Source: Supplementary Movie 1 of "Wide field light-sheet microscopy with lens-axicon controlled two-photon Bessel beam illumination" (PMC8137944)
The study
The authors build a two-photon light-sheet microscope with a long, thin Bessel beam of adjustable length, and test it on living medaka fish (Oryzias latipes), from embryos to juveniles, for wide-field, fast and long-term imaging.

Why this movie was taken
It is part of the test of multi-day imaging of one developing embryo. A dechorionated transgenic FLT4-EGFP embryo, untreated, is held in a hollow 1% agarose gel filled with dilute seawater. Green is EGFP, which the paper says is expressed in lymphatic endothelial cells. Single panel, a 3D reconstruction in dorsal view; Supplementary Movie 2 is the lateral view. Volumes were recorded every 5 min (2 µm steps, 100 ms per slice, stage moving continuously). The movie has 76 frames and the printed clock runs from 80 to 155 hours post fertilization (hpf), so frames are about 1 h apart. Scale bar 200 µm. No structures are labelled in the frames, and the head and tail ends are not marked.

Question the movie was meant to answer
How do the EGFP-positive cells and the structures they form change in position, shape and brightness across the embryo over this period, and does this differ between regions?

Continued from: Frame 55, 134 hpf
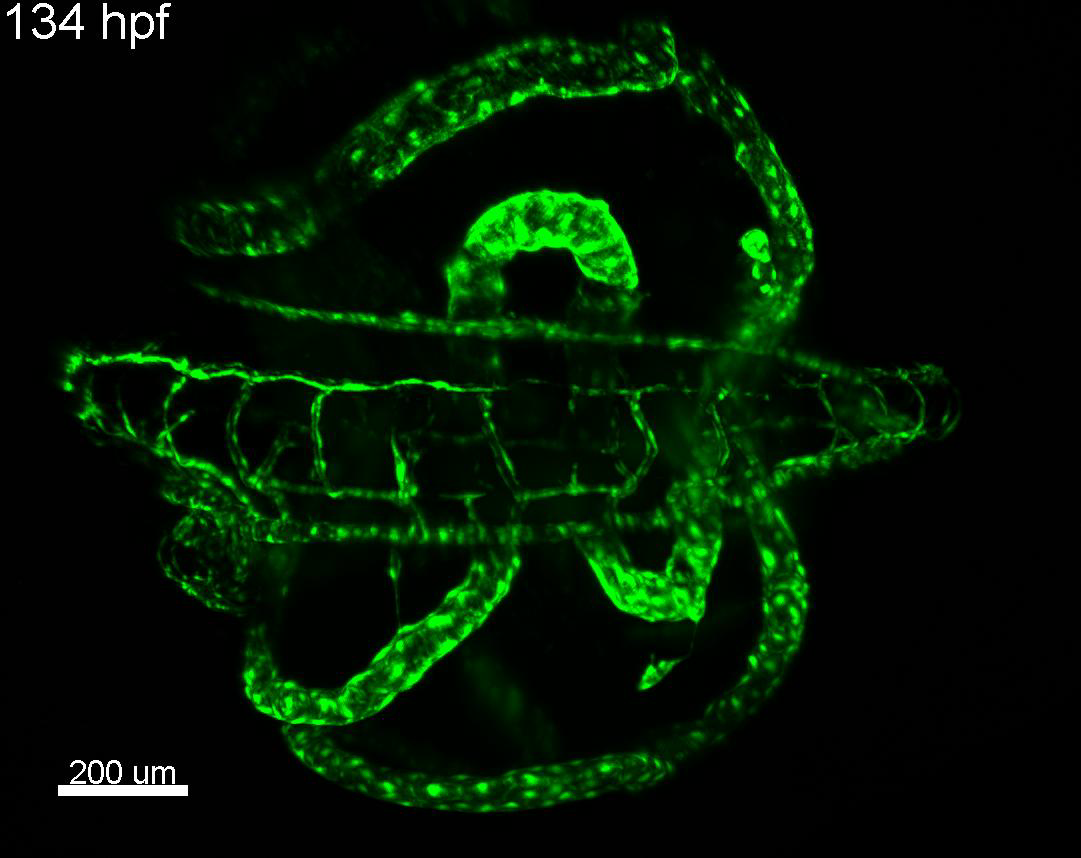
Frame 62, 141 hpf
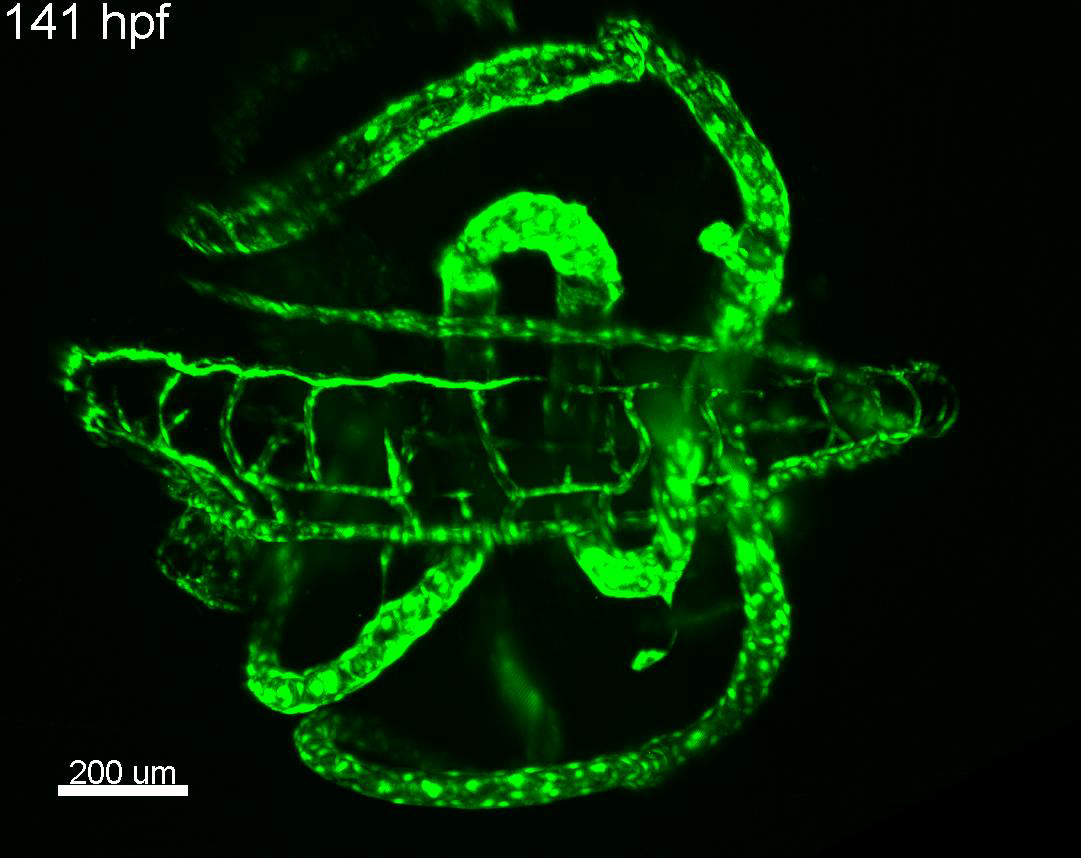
The endothelium along the branch tips keeps thickening away from the plexus. Its bright, continuous part had just reached a mid-trunk branch at 134 hpf, passes it by about 136, then slows sharply with a tapered front. Farther along, the tip line stays thin and broken. Cells may be moving in to thicken the thin track, although stronger reporter activity in cells already there would look similar. The short basal stub does not regrow, supporting a failed sprout.

The long strand is broadening, from about 17 to 22 µm in its plexus-side half, and its single file of beads becomes two staggered rows. That is what a cord would look like as it gains cells or opens into a tube.

Drift has changed character. Mid-trunk branches move only about 15 µm and no longer spread apart, so the trunk's lengthening has probably slowed. The outer vein that had been nearly still shifts 30–40 µm inward, and the deep bend of the arched vein rises toward the body, drawing farther from the cell it left behind. This is not whole-embryo drift; yolk consumption shrinking the surface beneath these veins is a likely cause.

The cell group on the outer vein stays with the wall as it moves, supporting an attached outpocketing. Brightness still fluctuates globally, so promoter activity cannot be compared.

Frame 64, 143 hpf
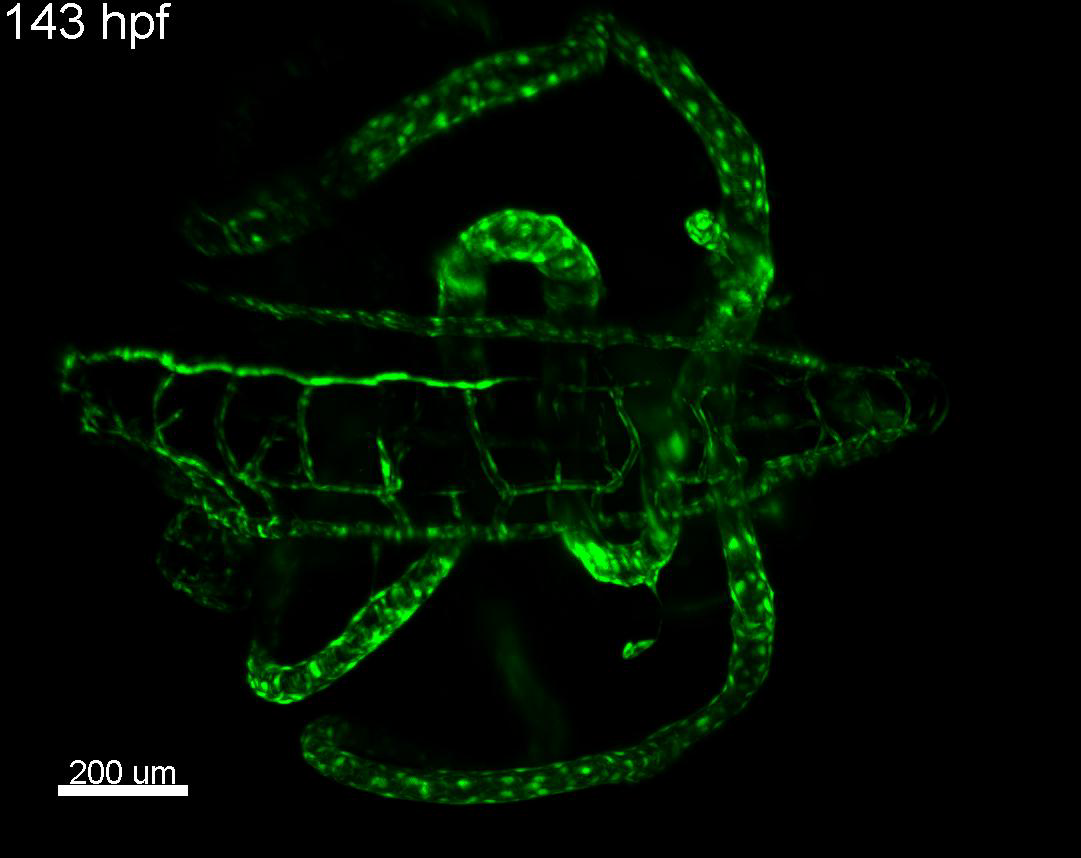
The yolk veins are being drawn inward, and faster than before. The outer vein shifts about 25 µm in 2 h, mostly after 142 hpf, and the arched vein's far limb moves about 30 µm while its near limb barely moves, so the loop narrows. The trunk ends move much less, which still fits a shrinking yolk, perhaps with a brief posture change. The small cell tethered to the deep bend by a fine thread travels with it.

The basal bridge shows paired bright walls around a darker core, suggesting that it has become a hollow tube like the axial branches, some of which already showed such paired walls at 122–127 hpf. Dimming across the whole display reduces the glare, so lumens may be newly visible rather than newly formed, and flow is not shown. The tip line stays strikingly bright and solid, and its front shows no clear advance.

The cell group beside the outer vein, about 50 µm across with several bright spots and a fine process toward the wall, looks like a small vascular bud.

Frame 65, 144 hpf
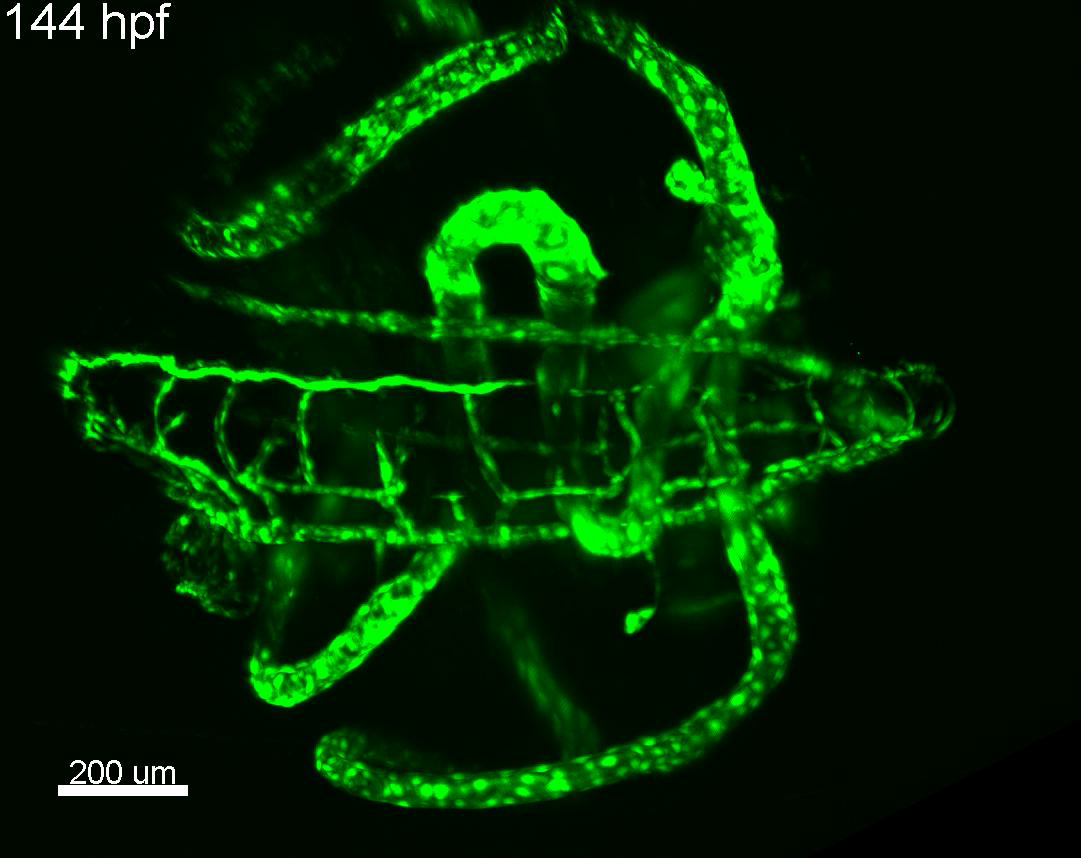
The yolk circulation has shifted beneath an almost stationary trunk, and the yolk or its covering has probably rotated or been deformed. In one hour the outer vein's apex swings about 60 µm and the bud beside it moves about 80 µm, while the arched vein's deep bend rises about 45 µm, taking its tethered cell along. The far lower portion of the outer system bows outward by 30–35 µm, yet the axial branches and basal bridge hardly move. Such an abrupt, mixed-direction shift corrects my yolk-shrinkage explanation, which cannot account for this phase; a body movement or yolk-sac contraction is more likely, with slow shrinkage still possible underneath.

The bud now meets the vein wall broadly, which supports attachment, although tilt could create overlap. The tip line's front shows no clear advance, and the midway thread reappears as everything brightens, so neither growth nor stronger FLT4 promoter activity can be inferred.

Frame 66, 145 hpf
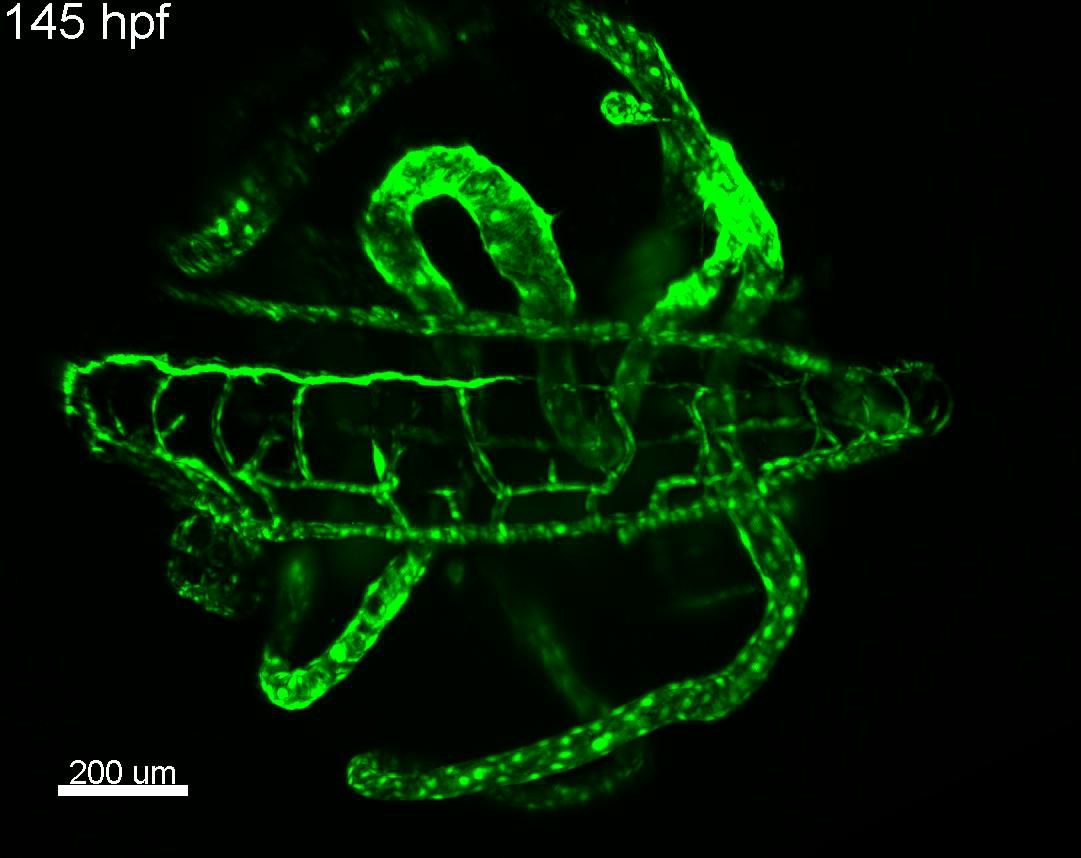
The yolk circulation slips sideways beneath the trunk again, this time mostly in one direction. The arched vein's apex and deep bend move about 100–120 µm farther toward the arched-vein flank, and the bud moves about 150 µm, while the axial branches shift by 10–15 µm at most. At the same time, the large vein at the edge of that flank fades and partly drops from view as another vessel segment appears beneath the outer vein on the plexus side. That pattern fits the yolk rolling under the body. Muscle twitching or yolk-sac contraction could drive it, but growth or endothelial migration would be too slow and would not move whole vessels together.

The roll exposes the plumbing: the deep bend seems to curve back up to join the outer vein, so the two are probably one winding route. The bud now sits on a narrow neck with a darker centre, so its broad contact at 144 hpf was partly overlap; it may be a small hollow outpocketing.

In the trunk, the thread midway up the branches now shows as a nearly continuous line about 700 µm long on a display dimmer than at 144, so a third longitudinal route has assembled or come into view. It looks softer than the branches and probably runs deeper. In zebrafish, lymphatic precursors collect midway up the trunk, at the horizontal myoseptum [PMC8205915], but this line's identity is open. The tip line's front shows no clear advance.

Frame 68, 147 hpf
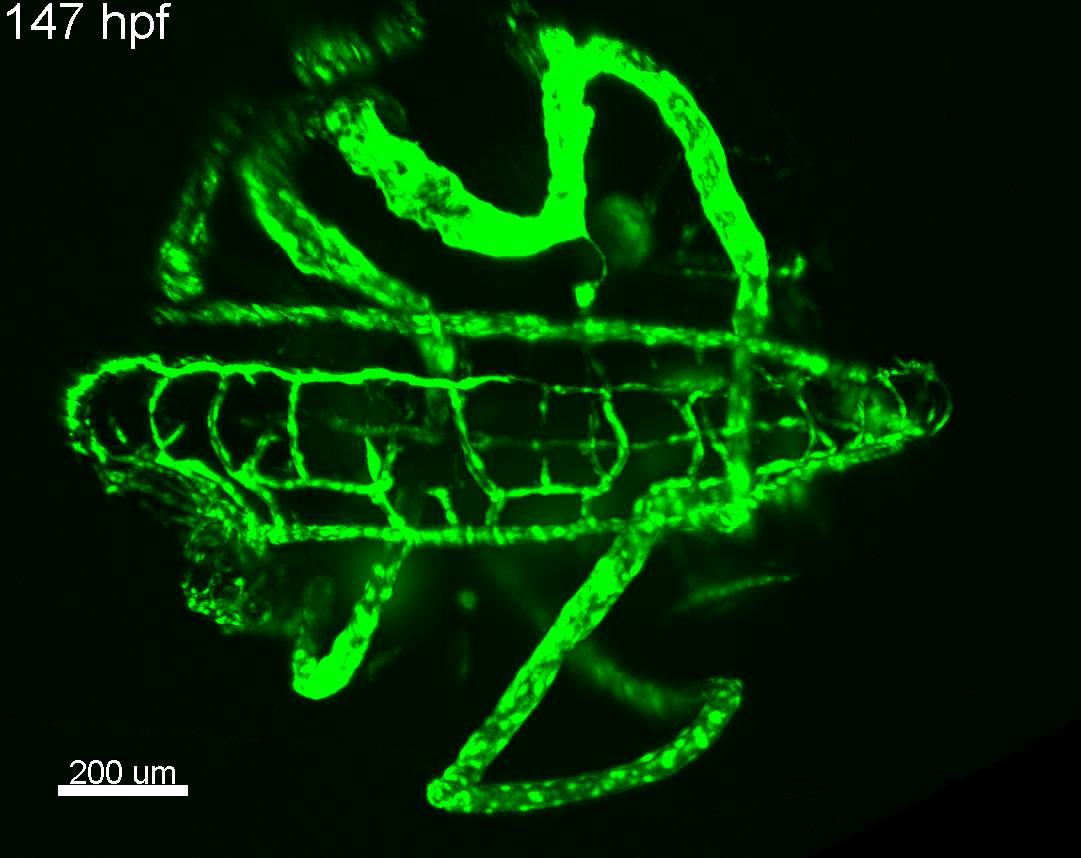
The yolk keeps rolling beneath a nearly still trunk, still carrying the veins toward the arched-vein flank. The deep bend emerges from under the trunk, rising about 200 µm by 146 hpf and roughly 130 µm more by 147, while axial branches shift 10 µm or so. On the plexus side, the lower part of the outer vein is drawn under the axial tract and its curve straightens into a V. Coordinated motion over both flanks supports yolk rotation, probably driven by body or yolk-sac movements, rather than vessel growth. The bud leaves the view, so its fate is unknown.

The exposed bend now runs visibly up into the outer vein, strengthening the single winding route. The tethered cell trails from it on a curved thread toward the trunk, perhaps a strained endothelial connection.

With the vein gone from behind, a short process descending from the tip line, faintly visible since about 134, stands out opposite the basal stub, with a bright spot between them. They may be parts of an incomplete rung, so calling the stub a failed sprout was too firm. The tip line's front holds; global brightening precludes reading promoter activity.

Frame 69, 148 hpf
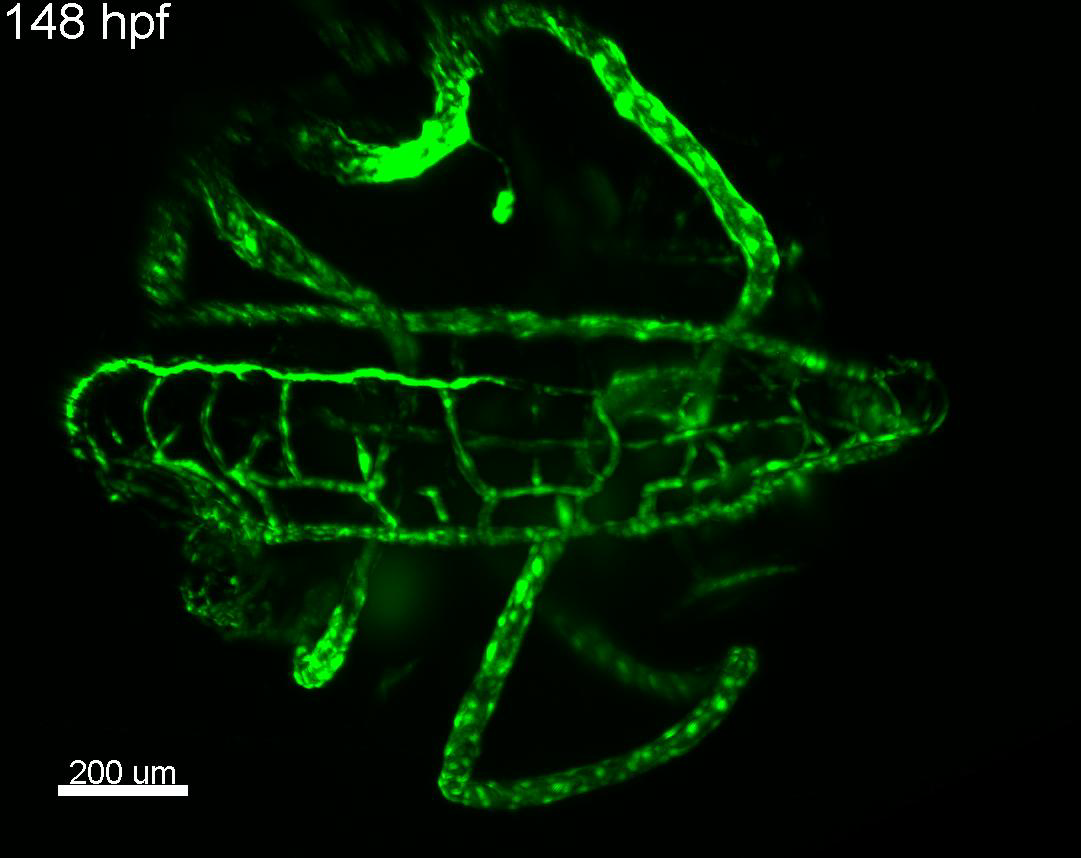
The yolk keeps rolling beneath the trunk, now partly along the body axis as well as toward the arched-vein flank. In one hour the deep bend travels about 230 µm diagonally toward the plexus end, and the point where the plexus-side outer vein crosses the axial tract slides about 140 µm the same way, while axial branches shift only 5–20 µm. Vessel growth cannot explain this; body or yolk-sac movement remains the likely driver.

The roll draws a broad bend out from the axial tract to beneath the mid-trunk branches. It appears to link the outer vein descending from the arched-vein flank to the one on the plexus side, suggesting one winding route across both flanks, though depth overlap leaves that join uncertain.

The tethered cell travels about 185 µm with the bend and its thread barely lengthens, so it is not anchored to the trunk, weakening my strained-connection idea. Its two lobes may be two cells. The tip line's front still does not advance, and the basal stub is unchanged.

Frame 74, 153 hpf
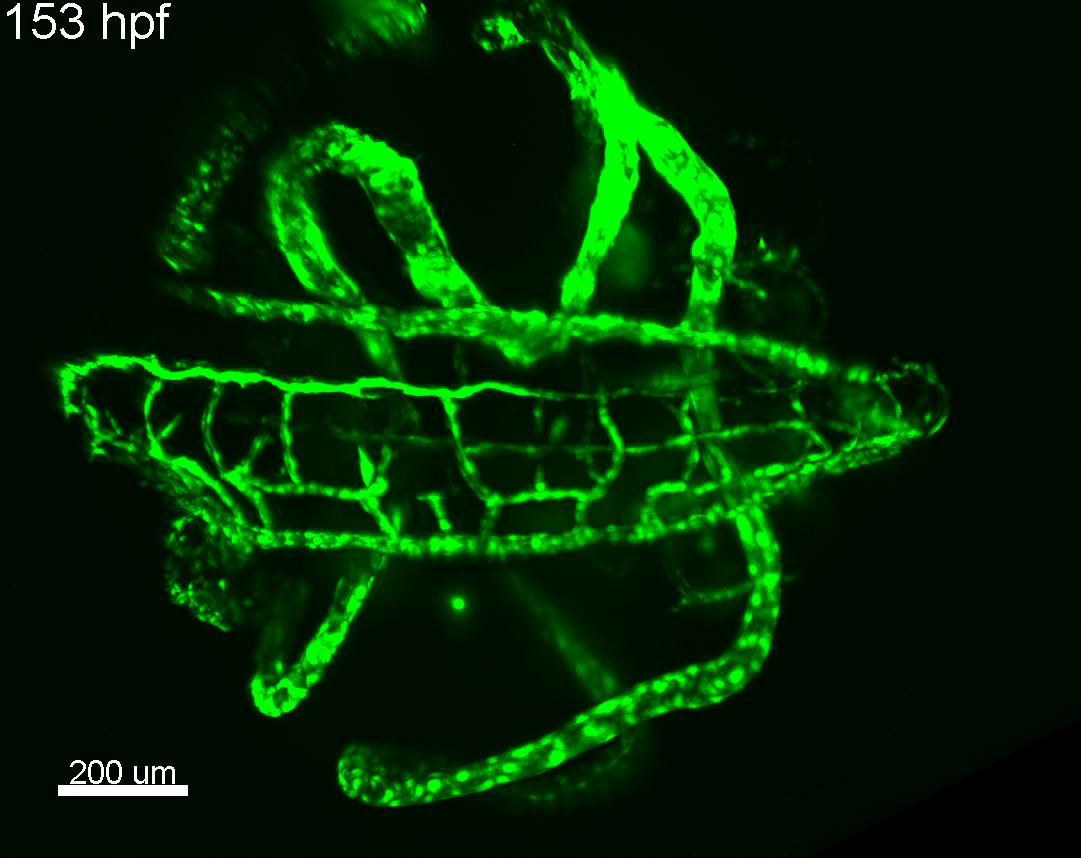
The yolk reverses its roll, so it is rocking beneath the trunk rather than turning steadily. The deep bend first slides another 125–150 µm toward the plexus end by 150, returns close to its 148 hpf position by 151, then swings back toward the trunk, about 200 µm by 152 and another 110 µm by 153, when it slips under the slender strand. The plexus-side outer vein's crossing point ends about 250 µm farther from the plexus, while axial branches move only about 10 µm overall. Such reversibility rules out growth as the main cause and favours body twitching or yolk-sac contraction, which hourly sampling cannot separate.

The reversal unrolls the outer vein into a tube running beneath the trunk from one flank to the other, strengthening the single winding route doubted at 148. A small body beneath the mid-trunk branches is probably the tethered cell, since it keeps a similar offset from the bend.

In the trunk, assembly resumes. Measured against its nearest branch, the tip line's bright front moves about 50 µm between 148 and 152 hpf, on displays of similar brightness, so the stall has ended. The long strand is now a cell-lined tube about 35 µm wide, comparable to the axial tract on the other side, and thin branches run between it and the tip line; some may only have been uncovered by the moving veins. The rung above the basal stub remains incomplete.

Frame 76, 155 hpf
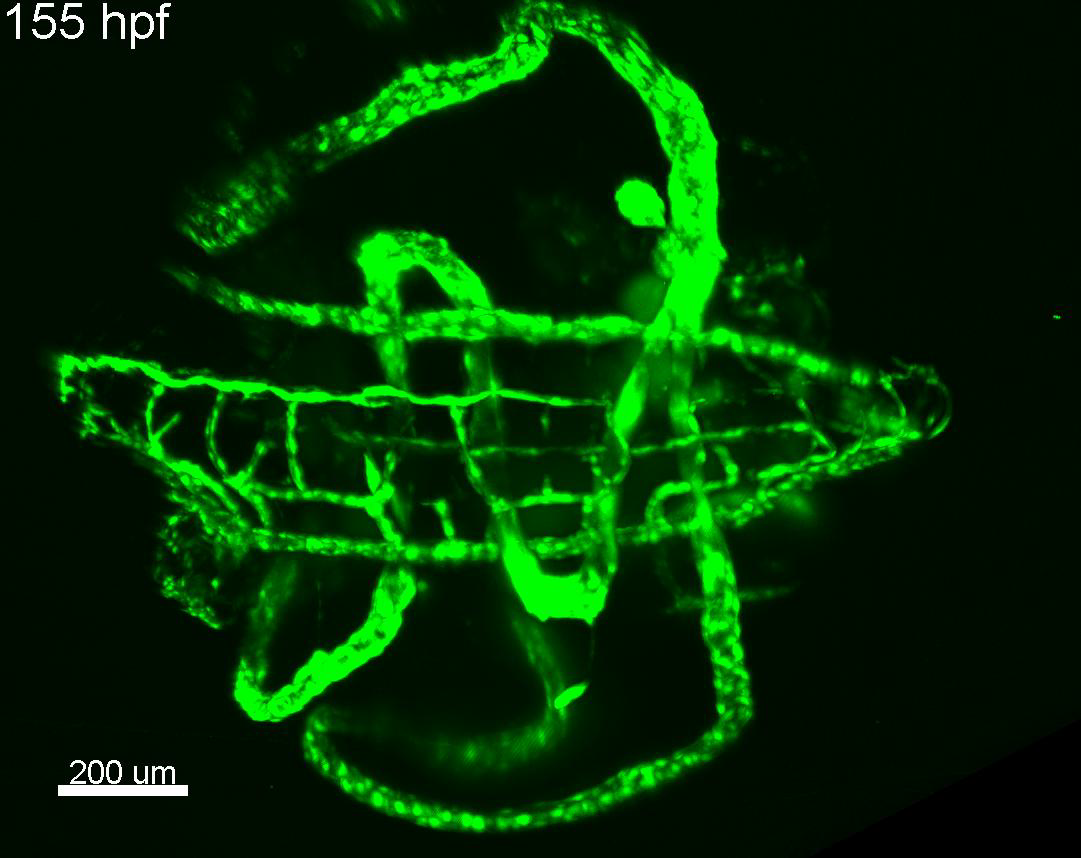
The yolk continues its return roll, carrying the arched vein's deep bend right across beneath the trunk. The bend moves about 200 µm per hour and emerges beyond the axial tract, while the axial branches shift only about 10 µm. Body twitching or yolk-sac contraction remains the likely driver. The tethered cell travels ahead of the bend at a nearly constant offset, and its thread is visible again at 155 hpf, supporting the identification at 153. The bud also returns beside the outer vein, its tapered end facing the wall, so it has persisted as a stable vascular outgrowth.

Along the branch tips, the bright line now reaches the next mid-trunk branch, about 50 µm farther than at 153. This continues the advance that resumed after 148, although overall brightening may exaggerate the last step. The basal stub's rung remains incomplete, and the thick branch that withdrew is still a spiked stump below the tip line.

By the end, regions clearly differ: trunk vessels have built a ladder and a second longitudinal tube by local remodelling in a lengthening body, whereas yolk veins mainly moved as intact tubes.

